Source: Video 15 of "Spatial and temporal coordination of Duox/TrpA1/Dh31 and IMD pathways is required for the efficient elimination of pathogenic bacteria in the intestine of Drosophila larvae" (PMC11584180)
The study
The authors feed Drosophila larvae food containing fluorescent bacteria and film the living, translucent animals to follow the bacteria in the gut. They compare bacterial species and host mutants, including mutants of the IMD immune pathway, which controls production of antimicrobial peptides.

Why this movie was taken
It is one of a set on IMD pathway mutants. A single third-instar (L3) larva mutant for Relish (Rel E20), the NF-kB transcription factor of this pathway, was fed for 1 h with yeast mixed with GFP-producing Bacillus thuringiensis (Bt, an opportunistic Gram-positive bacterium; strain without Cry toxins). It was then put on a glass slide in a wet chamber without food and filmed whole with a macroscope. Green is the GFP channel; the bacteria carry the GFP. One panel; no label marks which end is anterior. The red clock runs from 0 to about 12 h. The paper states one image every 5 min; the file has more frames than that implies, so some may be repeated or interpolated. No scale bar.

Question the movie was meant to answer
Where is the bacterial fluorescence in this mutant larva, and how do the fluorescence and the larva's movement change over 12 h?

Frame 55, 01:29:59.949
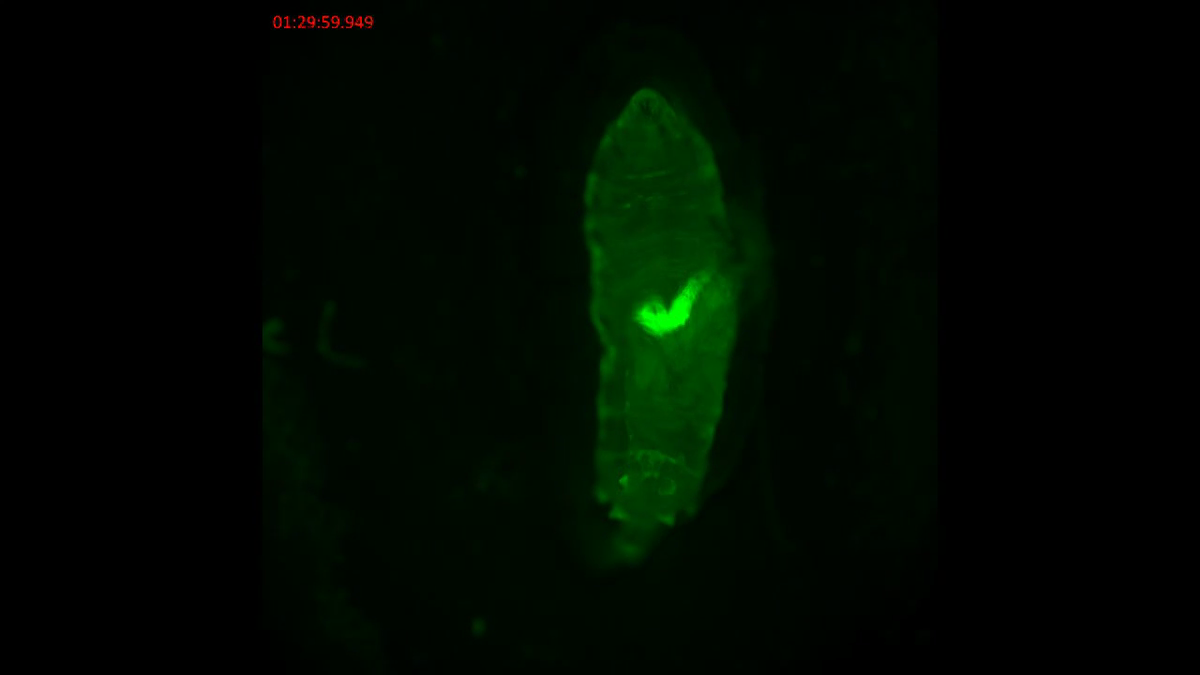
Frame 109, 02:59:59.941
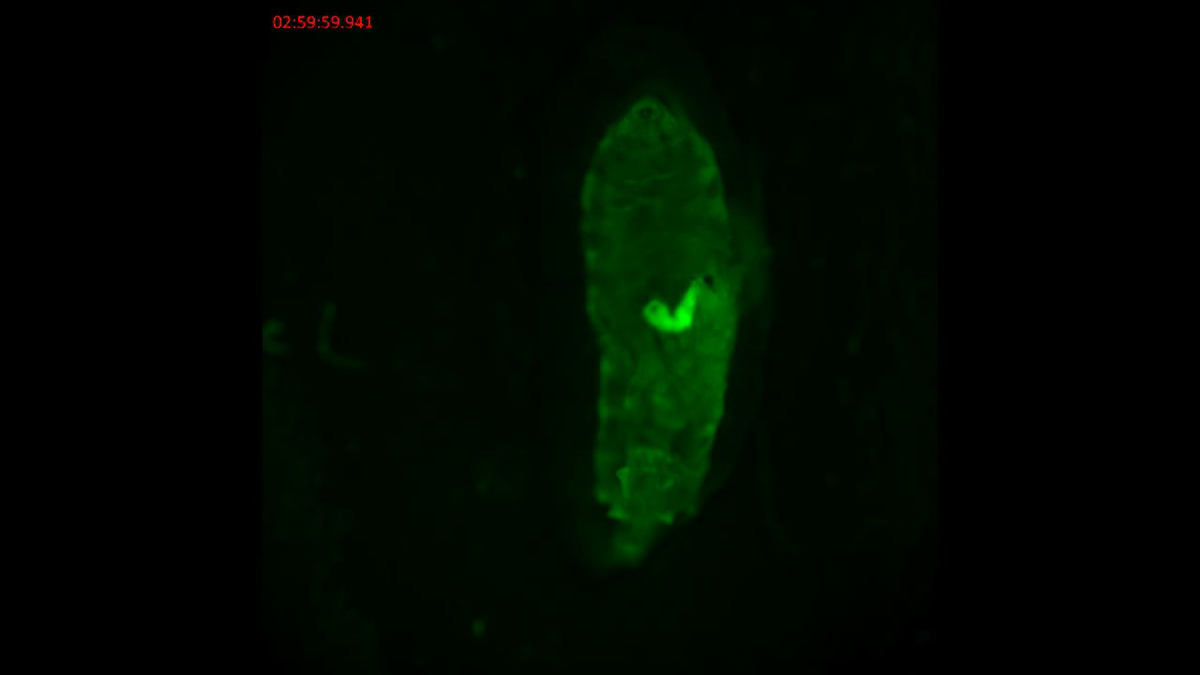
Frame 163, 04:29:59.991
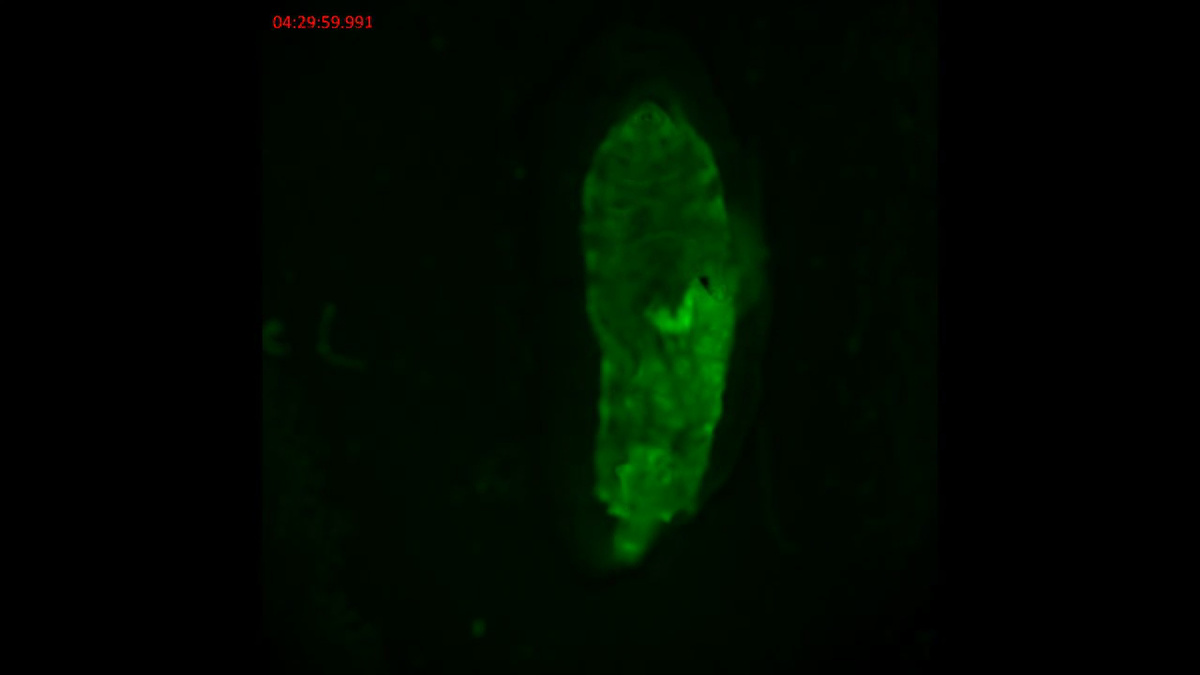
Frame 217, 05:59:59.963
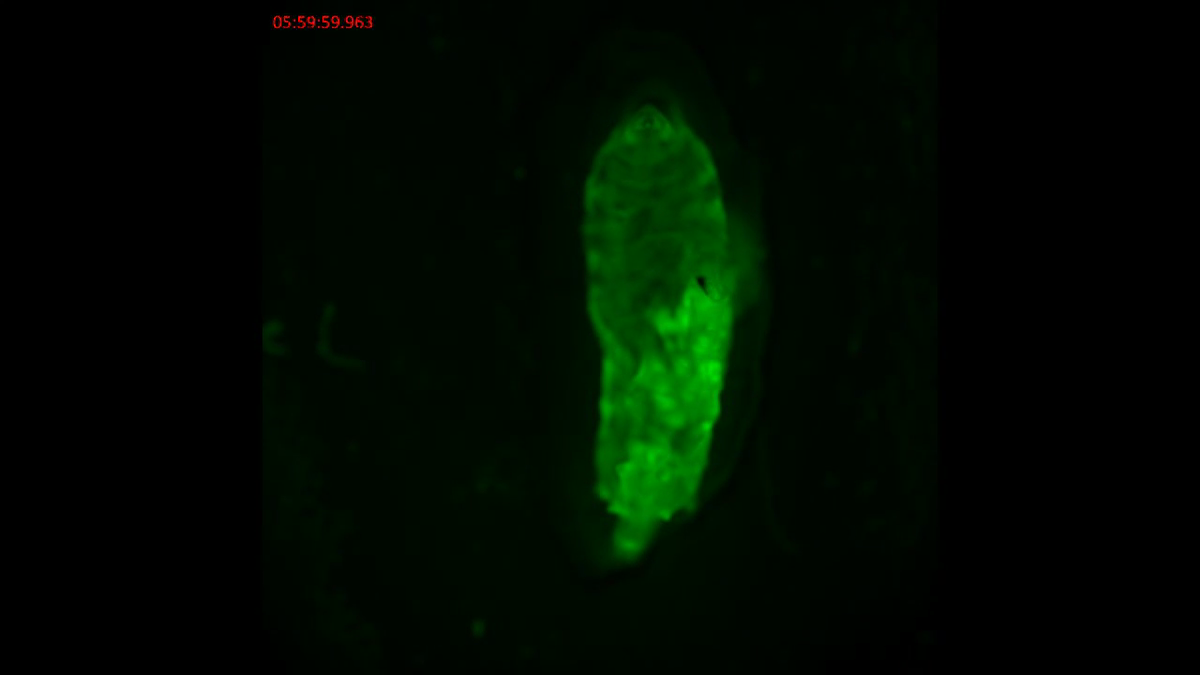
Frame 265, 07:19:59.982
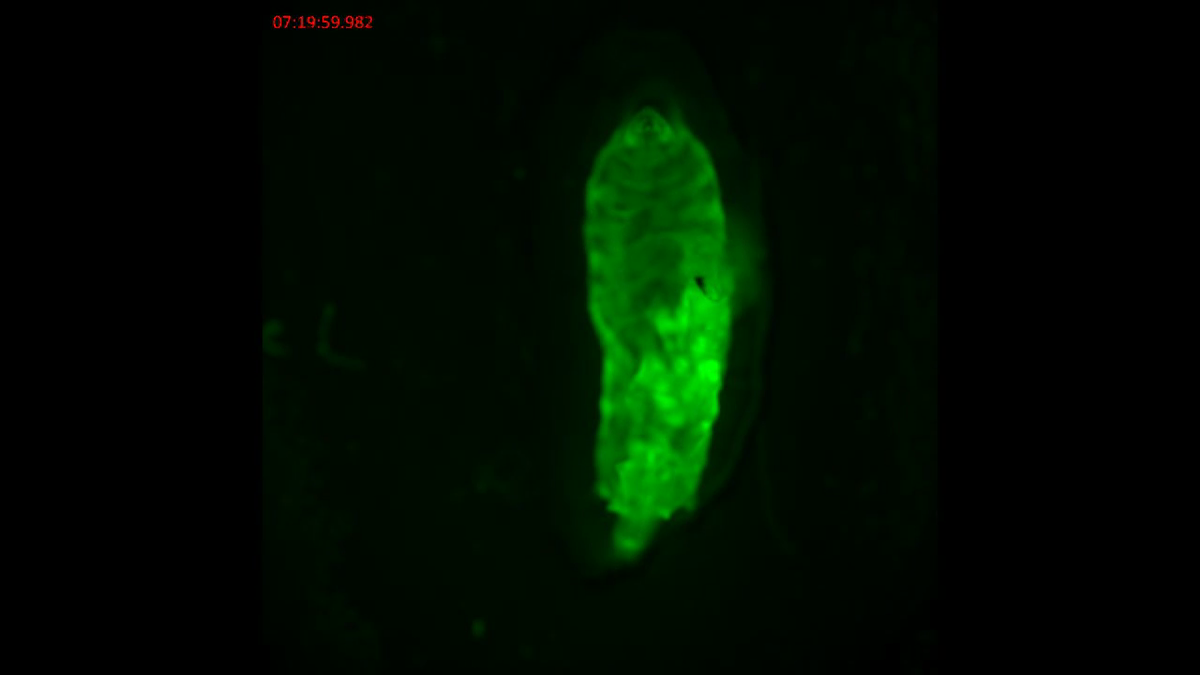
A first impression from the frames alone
Fluorescence rises at two separated rear sites at once, not as a front leaving the Bt mass. Seen: from about 3 to 6 h the flank beside the V and a patch near the tail brighten in parallel with no travelling edge, in rounded lobes, while tissue immediately ahead of the V lags by hours. A single leak diffusing through an open hemocoel should be graded around the mass and reach nearby front tissue before the tail. Possible readings are Bt already sitting in posterior midgut or hindgut loops below detection and growing once the gut stops, Bt passing a barrier that relaxes after death, or fat body autofluorescence. Notes favoured hemolymph; post-mortem growth inside rear gut loops deserves equal weight.

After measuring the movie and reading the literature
Motionless infected larva lights up tail to head
After an immune-deficient fly larva that ate glowing bacteria stops moving, green light rises through its whole body in order from tail to head over about four hours, rather than outward from the bacterial mass in its gut.

Stated first: nothing available here tells living Bt from free GFP or autofluorescence, or hemocoel from gut. Timing and place are seen; cause is inferred.

The first reader saw the rear of this Relish-mutant larva brighten at two separated places from 3 to 6 h and argued that a leak from the anterior Bt mass would not do that. The negative part holds. The 'two sites' part holds only for the first faint rise.

The larva is essentially motionless after about 2 h. The V-shaped Bt mass fades to a minimum near 4.6 h while the rear brightens. Total green is flat until about 3.5 h, then climbs 2.4-fold over a flat background, so redistribution from the V is unlikely to be enough, allowing for its early clipping.

Flank and tail patch do start together, at about 3.5 h, and the central dark band starts 0.7 h later. But the right-hand tissue between them starts with the flank, and by half-rise the dark band has caught up. Measured per pixel, half-rise forms one smooth sequence from the tail tip (3.85 h) through mid-body (about 6 h) to the front (about 7.9 h): rho -0.94 with body position, -0.09 with distance from the V. It survives changes of display gamma, and left, centre and right at one level rise together. The flank stands out because its amplitude is largest.

Posterior gut growth fits poorly: Bt there looks like sharp coils (Fig 4A), whereas here lateral edges and last segments keep the same schedule as the lobes. Similar rates over most of the body suggest growth in a body-wide space; gut CFU rise in these mutants and guts are damaged by 8 h. I put Bt growth in the body of a dying or dead larva at about 50%.

One metric applied to six movies finds the tail-to-head order in 2 of 2 IMD mutants fed Bt, 0 of 3 fed Ecc, and 0 of 1 wild type fed Bt. In PGRP-LC it covers the rear half only. Against my reading, the moving wild-type larva gains a tail cap early, and Rel + Ecc gains late tail light. A host optical change remains a serious rival.

The paper's thumbnails show the brightening; the text read mentions only anterior persistence. Bt growth in hemocoel and cadavers is known (PMC3325205). What is left as new is the tail-to-head order in two larvae. Deciding tests: larvae fed non-fluorescent Bt, hemolymph plating at 3-6 h, and filming with posterior spiracles blocked.

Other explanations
1. Host change (autofluorescence or optical clearing) sweeping a dying larva: 25%. For: tail light in the wild-type control and in Rel + Ecc. Against: strong body-wide rise in 1 of 6 movies only; LE + Ecc dims overall, tail included. Needs larvae fed non-fluorescent Bt; not available.
2. Growth in posterior gut loops (the reader's alternative): 10%. For: lobes behind the V; early common start of flank and tail. Against: posterior Bt looks like sharp coils (Fig 4A), not seen here; non-gut edges and last segments follow the same schedule. In thumbnails of TrpA1 and Dh31 larvae with posterior Ecc the glow stays local (other bacterium, low resolution). Needs a lumen dye; not available. Hindgut Bt could still seed the spread.
3. Simple leak from the V as main cause: 5%. Against: wrong direction, total more than doubles. It may explain the flank shoulder: the V loses about 6,100 units from 2 to 4 h while the other rear gains about 9,700 (V clipped early).
4. Air entering by the posterior spiracles gating GFP maturation or growth: 10%, as a reason for the order. GFP's need for oxygen is known (abstracts); oxygen not measured.
5. Display scaling, drift, saturation: under 3%.

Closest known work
PMC3325205 (opened, passages): nearest. States that vegetative Bt multiply in the insect hemocoel, cause septicemia, and live on in the cadaver (Galleria). Same: growth in hemocoel and dead host. Left as new: the tail-to-head timing, in two fly larvae.
PMC11584180 (opened): the source. Same movie; reports anterior retention, death and gut CFU increase, not the direction of the body-wide rise.
PMC7601982 (opened, passages): Bt spores and crystals fed to Drosophila larvae, with a dextran gut-sealing test; not lethal, no spread study.
PMC8866479 (abstract only): ingested S. marcescens crosses the fly gut within hours.
PMC3720247, PMC5863043 (abstracts only): C. elegans death fluorescence, an ordered intestinal wave; blue, anterior to posterior, other cause.
PMC10874491 (abstract only): fluorescent Xenorhabdus of insect-killing nematodes; no spread timing.

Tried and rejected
- Two independent sites: fixed-threshold maps and 10% onset give an early flank and tail; half-rise and steepest-slope maps give one graded sequence. Kept as a small shoulder only.
- Moving material: the lobe pattern at 6 h correlates 0.97 with 5 h and 0.89 with 12 h, 0.35 with 0 h, so fixed anatomy brightens; early movement lowers the 0 h value.
- One metric on all six movies: order holds in 2, fails in 4. Window starts at 2.5 h, so it misses Video 2's earlier tail cap, seen in a check. In Video 16 only 4 bins rise, two of them next to the Ecc mass, so its rho of +1.0 means little.
- The first script ran out of memory.
- Videos 5, 6 and 7 (posterior bacteria) could not be opened after five slots; Fig 4A and Fig 3-figsupp1 stood in.
- Searches for tail-first cadaver colonisation, spiracle oxygen and gut breach found no match.

